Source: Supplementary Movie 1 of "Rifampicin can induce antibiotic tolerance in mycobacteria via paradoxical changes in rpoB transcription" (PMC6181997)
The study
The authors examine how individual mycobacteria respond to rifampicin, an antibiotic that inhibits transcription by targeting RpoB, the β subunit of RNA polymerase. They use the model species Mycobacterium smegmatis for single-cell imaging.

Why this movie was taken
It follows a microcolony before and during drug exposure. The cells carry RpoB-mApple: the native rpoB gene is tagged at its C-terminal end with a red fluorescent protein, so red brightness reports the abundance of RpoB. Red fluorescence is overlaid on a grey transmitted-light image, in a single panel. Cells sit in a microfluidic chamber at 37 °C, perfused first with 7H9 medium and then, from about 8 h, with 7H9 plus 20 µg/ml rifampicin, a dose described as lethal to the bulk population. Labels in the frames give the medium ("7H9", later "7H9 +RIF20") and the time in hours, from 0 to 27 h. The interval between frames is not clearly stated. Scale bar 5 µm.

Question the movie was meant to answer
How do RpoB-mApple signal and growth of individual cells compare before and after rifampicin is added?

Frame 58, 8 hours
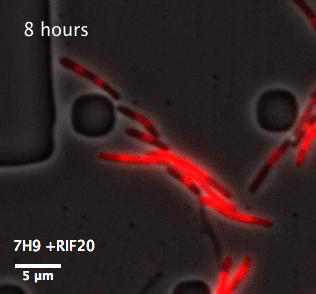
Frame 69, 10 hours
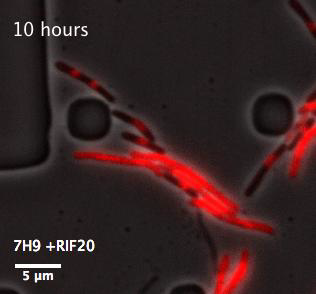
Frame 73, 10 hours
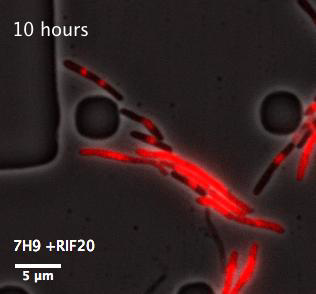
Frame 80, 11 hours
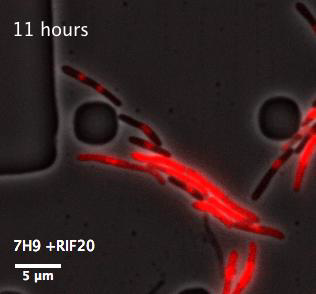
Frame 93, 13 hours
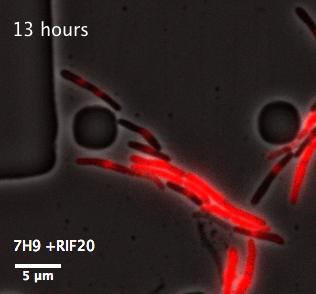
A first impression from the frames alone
After the earliest lyses, death falls on cells that had accumulated RpoB and resumed growth, while dim arrested cells stay intact. Seen: a not-very-bright cell below the cluster empties between frames 47 and 52. The later clear lyses (cluster lower edge by frames 88-93, paired cells near 110-114 and 124-128, far-pillar cell near 128, bent arm by 170, outer cluster end by 181) are cells that were RpoB-rich, or had been. Dim cells beside the pillar keep dark, intact outlines to frame 181, and an arrested cell touching the lysed debris also stays intact. Inference: partial recovery of growth may be hazardous, with elongation outrunning wall repair under uneven transcription, so arrest protects the envelope. This would make RpoB induction a risky route with two outcomes, multiplication or rupture. An intact outline does not prove that arrested cells are viable.

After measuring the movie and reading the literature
Bacteria that rally against rifampicin later burst
In one movie of mycobacteria under rifampicin, all six late burstings seen struck cells that had boosted the drug's target, five of them already fading, while two early burstings struck dim cells; the excess is not statistically secure and its cause is untested.

No test of cause could be run here: a membrane dye, slowed wall growth, drug wash-out and many colonies are all missing, and the one statistic is weak.

Rifampicin blocks RNA polymerase, yet some mycobacteria respond by making more of its RpoB subunit and grow again. Does late death fall on those cells?

In the main movie eight sudden losses are clear. The first two, at frames 49>50 and 53>54, strike rather dim cells, although the first was brightening slightly. The six later ones, from 87>88 to 179>180, all strike cells that were RpoB-rich or had been. Ghosts or debris mark these as ruptures. The arm bent around the pillar does not lyse; it divides. By eye, 0 of 7 dim cells against 6 of 14 bright cells or progeny burst late (p=0.06); counting early losses it is 2 of 9 against 6 of 14 (p=0.40).

The proposed reason, growth outrunning wall repair, fits poorly. Five of the six late victims were already dimming. Two had a stationary visible pole, cell E for about 28 frames and cell F for about 14-19. Two more showed no visible growth, but their length could not be tracked. Two cases go the other way: C was still brightening, and G was still advancing. Relapse is thus a common prelude, not a rule. Nor is it a sentence: at least two dimmed, formerly bright cells stayed intact. Overall red also declines late, so bleaching may contribute.

The second movie agrees only in part. Two bright cells vanish abruptly after their RpoB-mApple fell four- to five-fold. But one was enlarging during part of that fall, at least two others faded without vanishing, a dim cell was also lost, and wash-out cannot be excluded.

The source paper plots the relapse itself and says growers were not guaranteed to survive. Its only lysis data are two cells within 6 h, outside the grower group. What is left as new is the link to late rupture, not found in what I read; Supplementary Figs 9, 11, 14 and 15 were not viewed. Lysis tied to elongation is known for beta-lactams in E. coli.

Six of the eight lyses lie near one debris patch, so a local hazard is possible. Intact dim cells may be dead but rigid, so protection by arrest is not shown.

Best test: lysis rates of never-induced, growing and relapsed cells in many colonies, with a membrane dye.

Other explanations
1) Elongation outruns wall repair (first reader). For: G advancing, C bright, second movie-2 cell enlarging earlier. Against: E and F stationary, D and Y show no visible growth; the growing pillar arm divides and survives. About 0.2.
2) Chance in one small clone. For: p=0.06 late, 0.40 overall; relatives; two early dim lyses and one dim fade-out in movie 2. Against: all six late lyses fall on one class. About 0.3.
3) Local hazard: neighbour's lysis, debris, crowding. For: 6 of 8 lyses (A, C, D, E, Y, G) lie in or beside one debris area. Against: B and F do not; the cell touching the debris survives. About 0.2 as contributor.
4) Detection bias against dim losses. A, B and a dim cell in movie 2 were detected; minor in movie 1, larger in movie 2.
5) Dim cells already dead but rigid. For: paper reads nucleoid contraction and dimming as consistent with death; PMC8433163 finds most cells PI-positive after 12 h. Compatible with the pattern; removes 'protected'.
6) Artefact, wash-out, light damage. Movie 1 leaves ghosts or debris, so rupture is real; wash-out possible in movie 2; light damage to bright cells not excluded.

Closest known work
Nearest: PMC6181997 (source, opened). Same: RpoB rise, growth, then RpoB fall and arrest; growers may die. Left as new: that late ruptures in this movie (6 of 6) fall on such cells, mostly after dimming.
PMC8433163 (opened): M. smegmatis on chip, rifampicin 12 h; most lose reporter and are PI-positive; no link to regrowth under drug.
PMC7242378 (opened): lepA and rpoB tolerance; no lysis by fate in passages read.
PMC10333910 (opened): E. coli, beta-lactam; lysis probability rises with elongation; different drug, lysis during growth.
PMC12758538 (opened): E. coli disrupted arrest has leaky membranes; not rifampicin relapse.
PMC10913748 (opened): FtsEX-RipC needed by M. smegmatis in rifampicin; wall-balance lead only.
PMC13298992 (search abstract only): growth-arrested Mtb tolerate ethambutol.

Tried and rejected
Lysis during fast elongation: not supported for E and F, doubtful for D and Y, not excluded for C and G. Pillar arm as a lysed cell: rejected. Single early lysis: rejected, there are two. Tip tracking of D and Y hit the window edge, G's second track was noisy; not used as proof of arrest. Movie-2 loss detector: first version swamped by registration slips and label text; second found two bright and one dim loss but also flagged cell movement (f133-136), so no rate was taken. Fisher tests too weak to decide. Eight searches found no report of late lysis in rifampicin growers.

